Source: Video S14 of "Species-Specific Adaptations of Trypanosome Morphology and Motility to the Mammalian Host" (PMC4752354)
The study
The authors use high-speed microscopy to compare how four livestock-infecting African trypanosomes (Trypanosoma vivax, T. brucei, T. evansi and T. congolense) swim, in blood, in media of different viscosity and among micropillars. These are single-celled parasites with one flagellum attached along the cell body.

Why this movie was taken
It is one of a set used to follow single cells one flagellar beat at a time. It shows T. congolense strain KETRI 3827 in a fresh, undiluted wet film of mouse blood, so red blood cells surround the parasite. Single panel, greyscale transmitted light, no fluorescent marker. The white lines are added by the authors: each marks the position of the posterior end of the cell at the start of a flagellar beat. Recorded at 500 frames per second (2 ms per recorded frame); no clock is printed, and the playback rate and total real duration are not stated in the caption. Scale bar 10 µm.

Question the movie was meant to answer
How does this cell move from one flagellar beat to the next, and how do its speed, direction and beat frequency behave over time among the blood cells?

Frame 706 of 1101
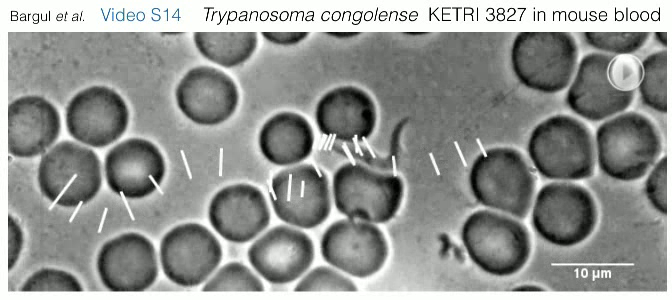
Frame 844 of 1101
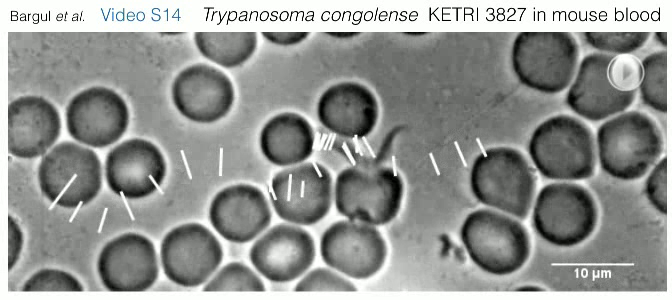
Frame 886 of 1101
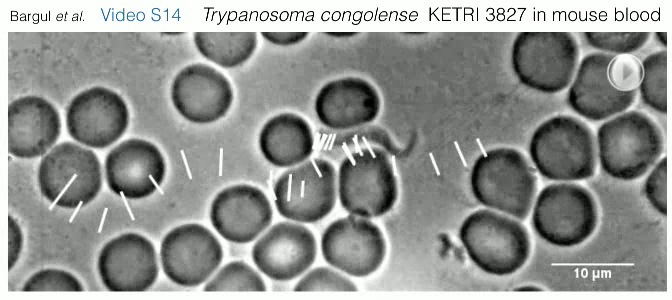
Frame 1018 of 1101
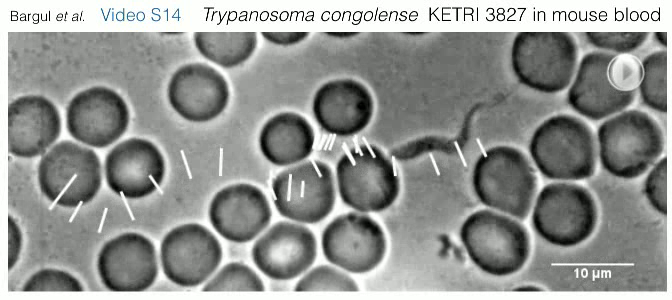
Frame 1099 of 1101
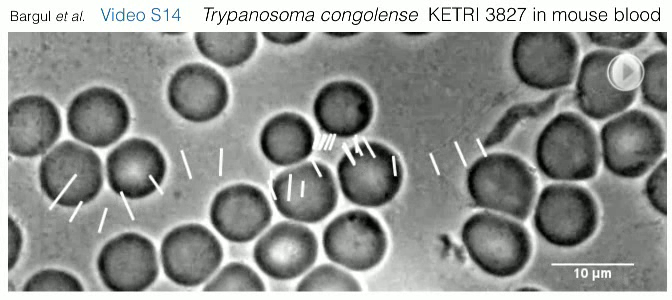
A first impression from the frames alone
A strongly bent flagellum holds and tightens its hoop during the second pause. Seen: between frames 910 and 942 the hoop keeps its form but becomes smaller and draws back. Notes describe about 40 frames without a travelling wave before forward beating returns. Established: a passive elastic rod released from load tends to straighten. Inference: dyneins may hold the bend statically, or the red cells may clamp the tip and rear so that compression tightens it. Either would differ from the first pause, in which a shallow S froze with the front free. The two pauses may have different causes.

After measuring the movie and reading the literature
Parasite's front end pauses in a hoop
A trypanosome among red blood cells bends its front end into a tight hoop and holds it almost still for about a fifth of a second; the same cell also held a similar hoop one beat earlier with its tip in the open, so, in this one cell, a clamped tip was not needed.

What causes the hold is not measured here: there is no force or motor readout, no rod model was fitted, and part of the tip is hidden. What follows concerns one cell and one held hoop.

The hoop is real. It lasts from frame 905 to about 953 and is near-still from about 921 to 949, at most 0.17 px per frame against up to 0.06 for a distant red cell. From the 7206 ms given for this track, a file frame is about 6.5 ms, so the near-still part is about 200 ms. The radius falls from about 2.0 to 1.6-1.7 µm, then partly recovers: modest tightening, not continuous.

The first reader asked whether motors hold the bend or red cells squeeze it. The same cell offers two earlier hoops with the tip in open plasma. One (785-821) tightened from about 2.2 to 1.4 µm and was near-still at 801-821; the other (685-699) was not held. So in 1 of 2 tip-free hoops, tightening and holding happened without a clamped tip. The rear lay between red cells throughout, so confinement there remains open. The longest hold is still the one touching a red cell, whose edge shifts by about 12 px and gives way as the hoop ends.

Before the hold the bend moves towards the tip, from 57 to about 25 px, as in a reversed beat. It then stays 24-28 px from the visible tip to frame 945, and forward swimming follows. Two measurements weaken the idea of a complete stall: visible length shrinks by about 14 px by frame 945, and the hoop's apex widens slightly. Flagellum may have been hidden or may have crept through the hoop. The larger bend-to-tip distance after 961 is partly the tip reappearing.

The best reading, at about 0.65, is a reversed beat's bend paused at the return to forward beating and held largely by the flagellum, with red-cell contact perhaps prolonging it. A separate cause for the two pauses is not shown.

In five other movies no long hold was seen, but only S13 was examined closely; its two free hooks passed within about 130 ms. The automatic scan failed its control.

The paper already states that this cell's tumbling contains base-to-tip beats and periods without flagellar movement. Hook-like reversed beats in T. brucei and stalled, reversing bends in Leishmania are in print. What is left is the measured shape of one held bend and its tip-free counterpart.

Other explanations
1. Squeezing between a stopped tip and a confined rear. For: the tip abuts the red cell, its edge shifts by 12 px, release coincides with the edge giving way at 953, and the longest hold is the obstructed one. Against: one tip-free hoop was tighter and also held. Main cause 0.2; contributor 0.5. Rear confinement untested.
2. Slow bend or material movement through the hoop during the hold. For: apex widening and loss of up to 14 px of visible length by 945. Against: distance from visible tip constant at 24-28 px. 0.4, and compatible with the main reading, which would then be a slow turn-round rather than a full stall.
3. Tip adhesion to the red cell. For: the red cell is drawn to a corner at 897-909. Against: the corner rounds off by 919 while the hoop persists. 0.15.
4. Roll out of focus or file artefact. Against: sharp outline, normal frame differences. Some widening after 951 could be focus. 0.05.

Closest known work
Nearest: PMC4752354 (source; passages and 2 figures opened): same cell, same reversed beats and motionless periods. Left as new: shape and radius of the held bend, and its tip-free counterpart.
PMC3499580 (opened, passages): T. brucei reversed beats have higher amplitude and 'fold back against itself, producing a hook-like waveform'; reversal under crowding. No near-still hold in the passages read.
PMC7595685 (opened, passages): Leishmania switch in which a tip-to-base wave 'stalls and then reverses'. Opposite switch, free flagellum, no obstacle.
PMC9536576 (opened, passages): T. brucei pauses before tumbling and asymmetric high-curvature reversed beats, reversed dwell 0.21-0.52 s in modified lines. No obstacle or held hoop described in the passages read.
PMC10061002 (search listing only): bend initiation in sperm; distant.

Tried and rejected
First circle fit jumped to the neighbouring red cell; replaced by a path-constrained trace. Width as a material marker is too coarse to measure creep but leans towards some. Traces at 941, 949, 953 discarded. Arrest scan across movies failed its positive control. Elastic-rod model not run: stiffness and end loads unknown. Literature searches: checks. My earlier wording that the bend stayed within about 4 px and clearly travelled back after 961 is withdrawn as too strong.

